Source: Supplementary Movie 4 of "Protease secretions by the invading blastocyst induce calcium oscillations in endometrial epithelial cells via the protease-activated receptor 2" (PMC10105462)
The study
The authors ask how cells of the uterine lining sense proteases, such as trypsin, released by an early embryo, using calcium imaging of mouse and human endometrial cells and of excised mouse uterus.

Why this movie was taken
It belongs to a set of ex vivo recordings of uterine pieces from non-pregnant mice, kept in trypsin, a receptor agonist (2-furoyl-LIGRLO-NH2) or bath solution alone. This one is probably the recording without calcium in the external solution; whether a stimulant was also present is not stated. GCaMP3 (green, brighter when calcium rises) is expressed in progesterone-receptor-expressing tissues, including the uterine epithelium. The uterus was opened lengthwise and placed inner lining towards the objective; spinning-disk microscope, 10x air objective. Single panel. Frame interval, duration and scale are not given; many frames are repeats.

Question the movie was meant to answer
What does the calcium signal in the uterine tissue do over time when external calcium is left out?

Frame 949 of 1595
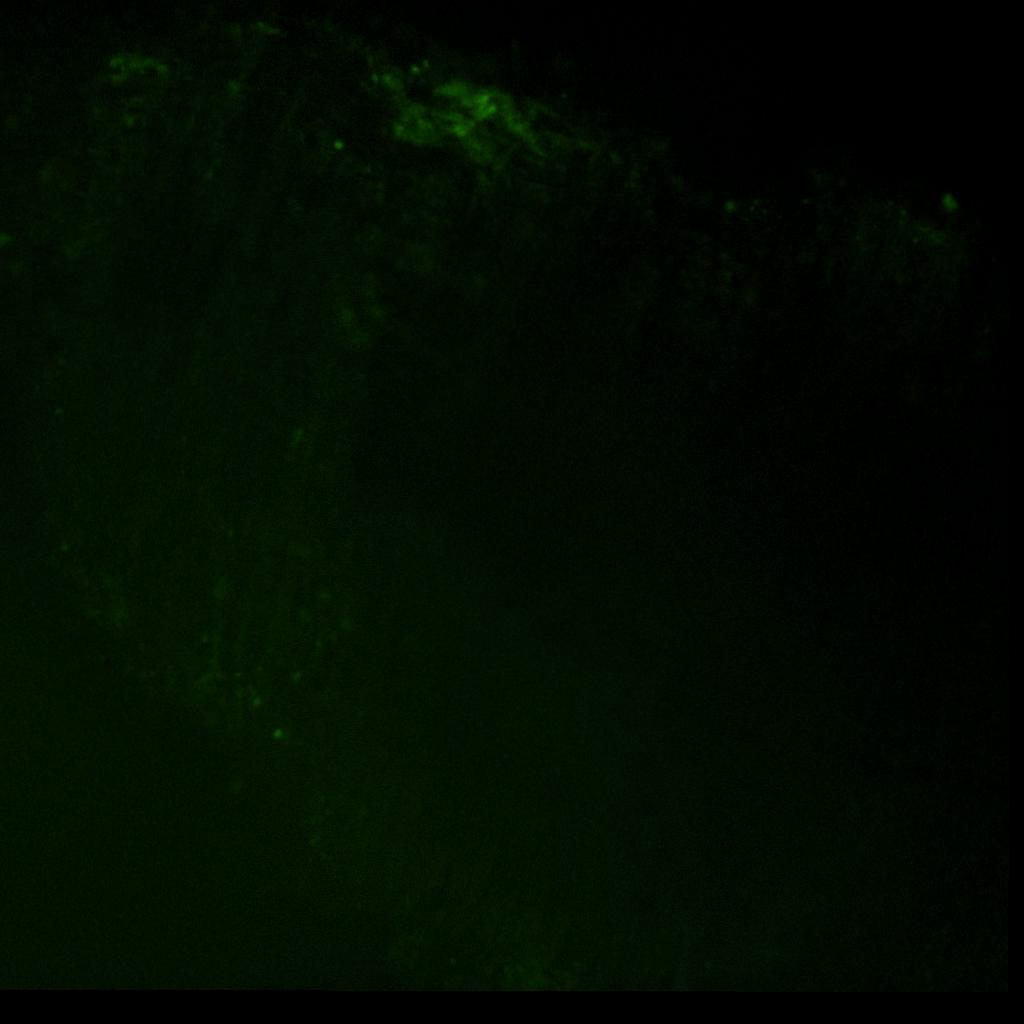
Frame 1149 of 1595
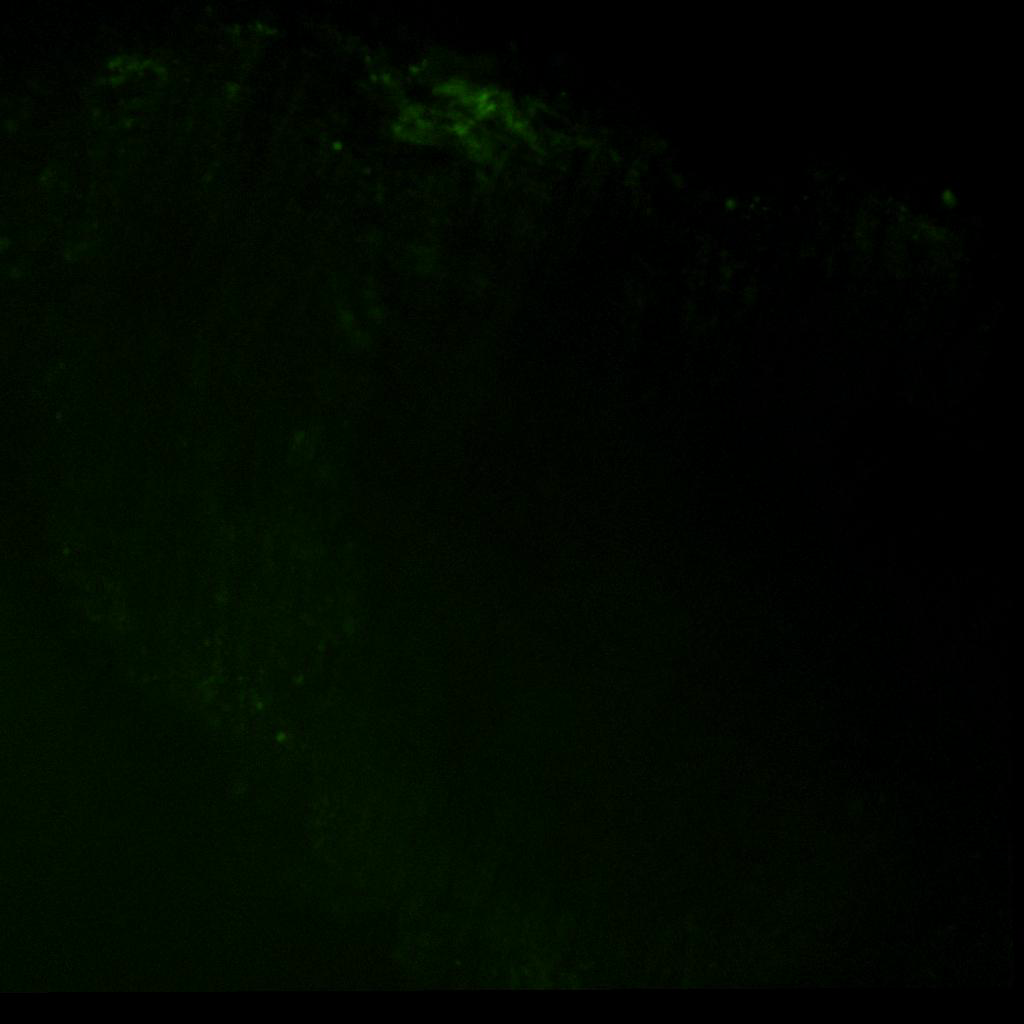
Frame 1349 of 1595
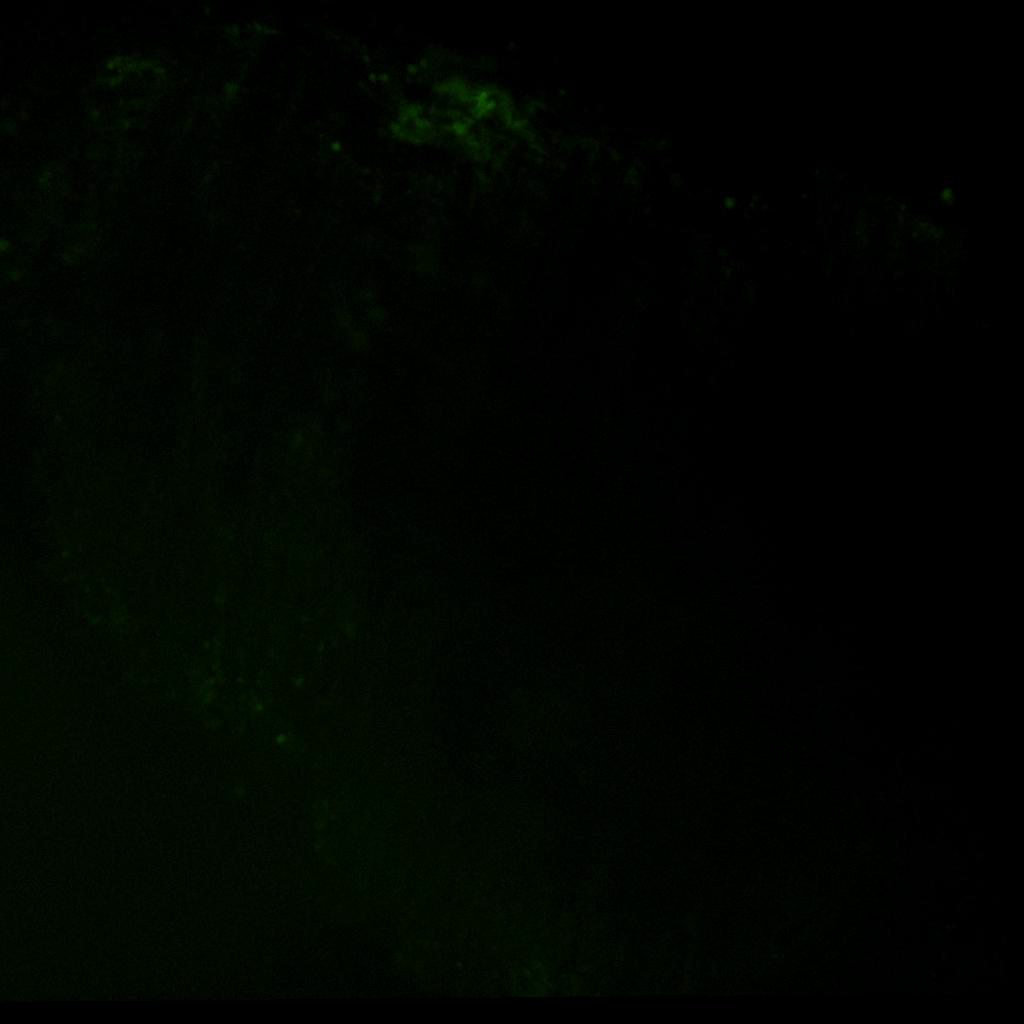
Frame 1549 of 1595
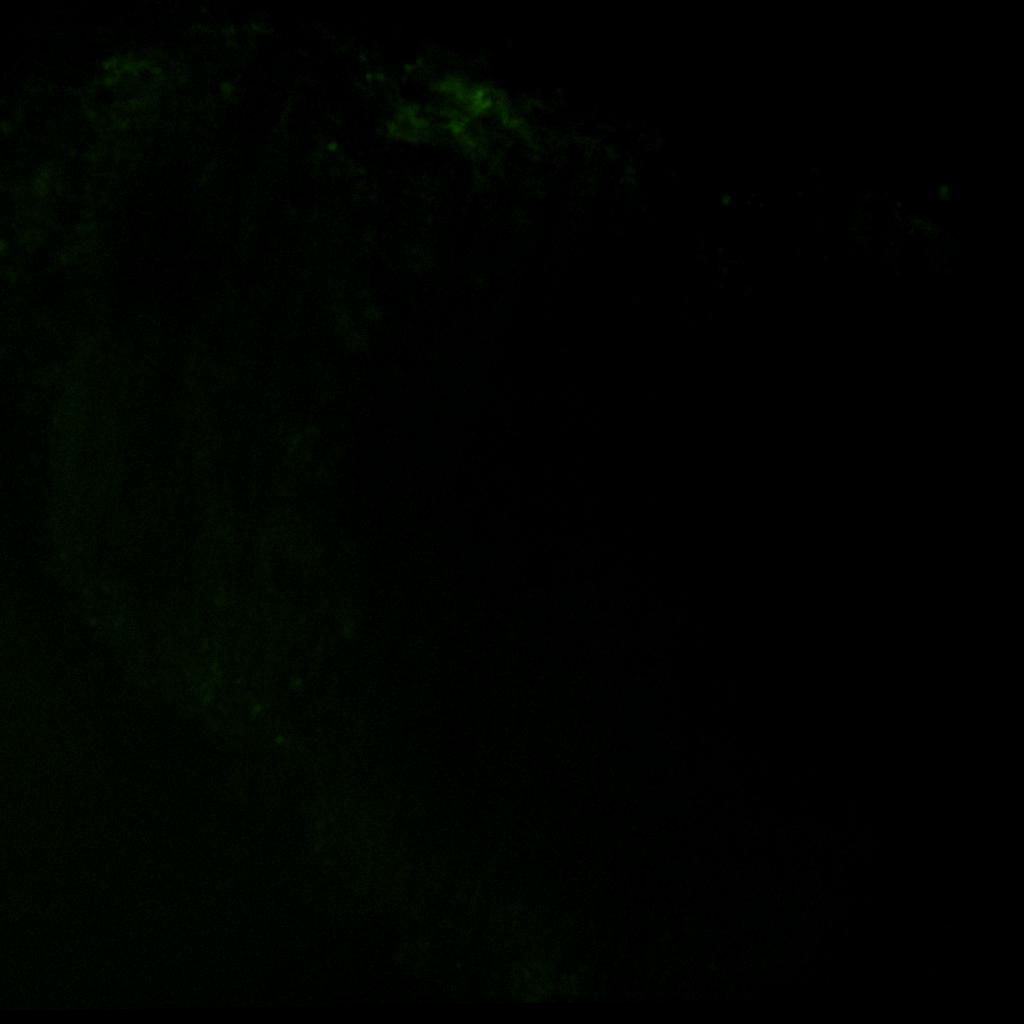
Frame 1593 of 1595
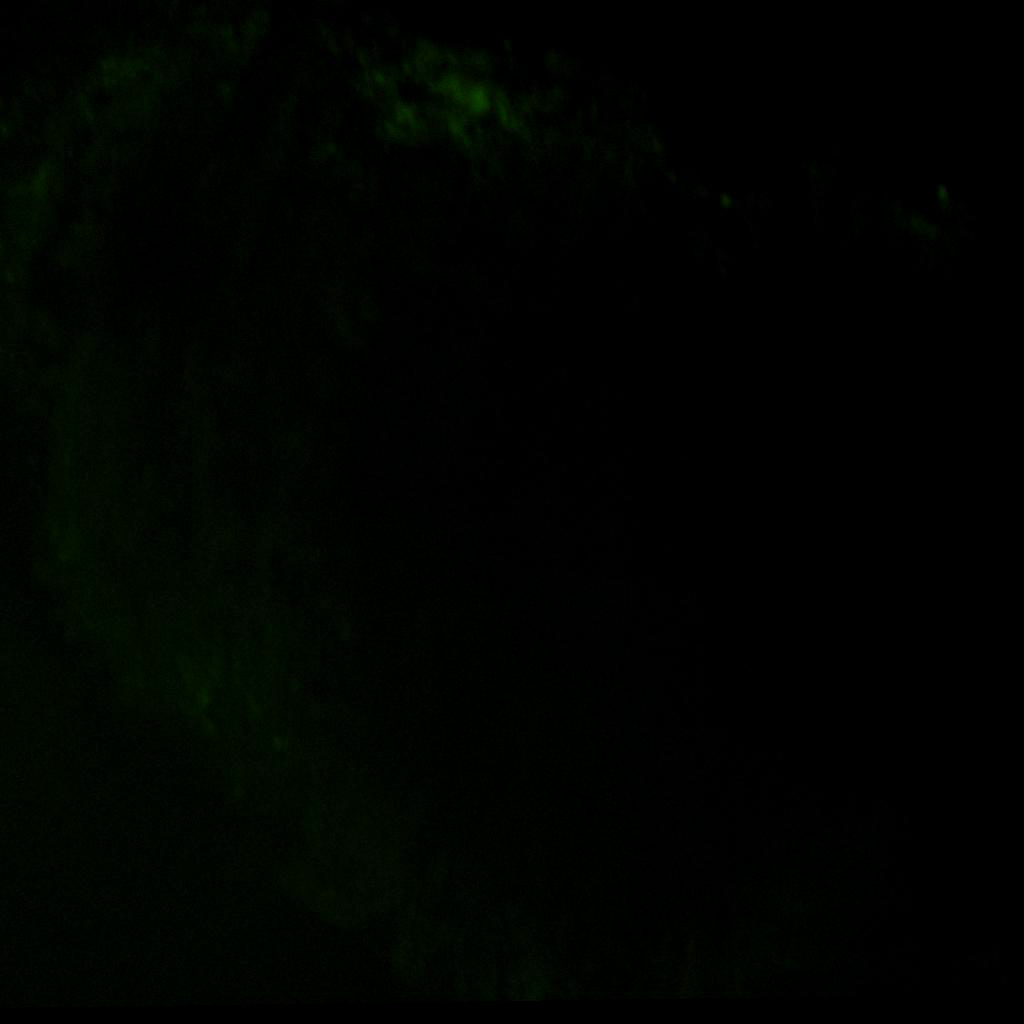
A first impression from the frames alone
A late GCaMP3 rise crosses the tissue in order after a long silence. Seen: after about 1500 frames of fading with only single-cell flashes, the upper corner brightens from about frame 1515, the flank by 1530-1540, the lower fold by about 1546 and the far end by about 1570-1585. Cells hardly shift and the bath gains far less, so focus or lighting explains it poorly. Inference: a slow cell-to-cell calcium wave (gap junctions or ATP), or a solution change reaching each region in turn, for example returning calcium or a stimulant. If external calcium was still absent, tissue-wide release from stores this late would be unexpected. The movie ends before recovery.

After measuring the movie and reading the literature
Late brightening sweeps across calcium-starved mouse uterus
In the last 5% of one recording of mouse uterus thought to be kept without external calcium, the fading calcium signal turns round and a brightening spreads from one corner across about a third of the image; the cause is untested, and something added to the dish is a likelier guess than a wave passed from cell to cell.

What caused this event cannot be tested from the files: there is no addition log, frame interval, bath dye or second calcium-free recording. What follows concerns one event in one movie.

The movie appears to show mouse uterus without external calcium, its GCaMP3 signal fading for about 1500 frames. The fade does reverse: mean green falls to 2.1 at frame 1519 and reaches 3.2 by 1591. Corner and flank roughly double, the lower fold gains about 30%, and the bottom ends barely above its start. Central tissue keeps dimming.

The rise passes the test in 328 of 1024 blocks, against 0-24 in earlier stretches. Median 30%-rise times run corner 1528, flank 1537, fold 1549, bottom 1564, far end 1579. A plane explains 71% of the variance, and onset advances about 21 px per frame along the tissue. The shuffle null ignores neighbour correlation, the path was drawn after seeing the map, and the far end is faint and cut off by the end of file, so the order is firmer than the exact timing.

Simple artefacts fit less well, but some measurements point their way. Shift stays near one pixel and fine contrast is steady in the bright patch, yet it falls in the corner and top-right. Bath beside the fold gains 24%. Before onset the bright patch moved about 2 px and the bath dimmed faster. Frames 1570 and 1594 are sharply blurred, and the last moves unevenly, 3 px in the fold but 0.7 in the patch: a touched dish or a contraction.

The ordinary account, at about 45%, is that something was added to the still dish. The paper names ionomycin as end-of-experiment control, and in cultured cells plots slow ionomycin rises in calcium-free solution and rises when calcium returns. Against this, no addition is stated for tissue, 0 of 3 other movies end this way, and no blur marks onset. A self-propagating wave (20%), tissue failure (15%) or an optical change (15%) remain open; straight-line and along-tissue distance both order onset, so geometry does not decide.

In the passages read, the paper says only that the oscillatory response was strongly reduced. The one ex vivo figure, Supp. Fig. 6, could not be opened; its legend covers other conditions. The nearest known result is that calcium-deprived uterine epithelial cells fade, then rise when calcium returns. Only the ordered spread across tissue is left as new. Until the experimental log is seen, the final 80 frames should not be read as calcium-free behaviour.

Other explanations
1. Self-propagating tissue wave (gap junctions, ATP or stores), perhaps ending in a twitch: about 20%. For: smooth order along tissue; non-rigid movement at 1594. Against: needs store or residual calcium release late in supposed calcium-free bath; n = 1; straight-line distance also orders onset (r 0.82), so geometry does not separate bath from tissue travel.
2. Slow tissue failure (leak, depolarisation, injury wave): about 15%. For: late, sustained, no recovery. Against: no direct sign of damage; untestable here.
3. Movement, tilt, focus, illumination or display: about 15%. For: falling fine contrast in corner and top-right, movement before onset, two blurred frames, very low signal, bath gain beside the fold. Against: steady contrast in the patch; shift of about 1 px; flank nearly doubles while the bottom is unchanged.
4. pH or temperature effect on GCaMP3, or autofluorescence: about 5%. No second channel to test it.

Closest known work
Nearest: PMC8381647 (opened, keyword passage): human uterine epithelial (Ishikawa) cells without calcium give one trypsin transient, then decline; returning calcium gives an immediate rise. Same fade-then-rise; cells, with a stated calcium return. Left as new: only the ordered spread across a tissue piece, in one movie, cause unknown.
PMC10105462 (source, opened): ionomycin rise in calcium-free solution and rise on calcium return in cultured mouse cells; no spatial front.
PMC11023258 (opened, keyword passages): wound-triggered calcium waves in ex vivo corneal epithelium, also tested in calcium-free media; other tissue, known trigger.
PMC12158927 (opened, keyword passages): trypsin calcium entry in endometrial cells; no front in the passages returned.
PMC3168483 and PMC11458798 (abstracts only): gut smooth muscle in calcium-free solution; calcium waves in embryonic gut.
Nine searches of openly licensed abstracts found no ordered calcium front in calcium-free uterus; this does not establish absence.

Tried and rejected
Pure clipping artefact: rejected with never-clipped pixels. Large drift: rejected by registration. Slow focus change: made unlikely by the bright patch, but not excluded in the corner and top-right, where fine contrast falls. Random ordering: rejected by shuffling, a weak null because neighbouring blocks are correlated. Routine end-of-file event: absent in 3 of 3 other movies. Bath front versus tissue wave by distance: both fit, undecided. First kymograph script failed, rerun. A straight edge near y 340 in the flank is present before the rise, so set aside.

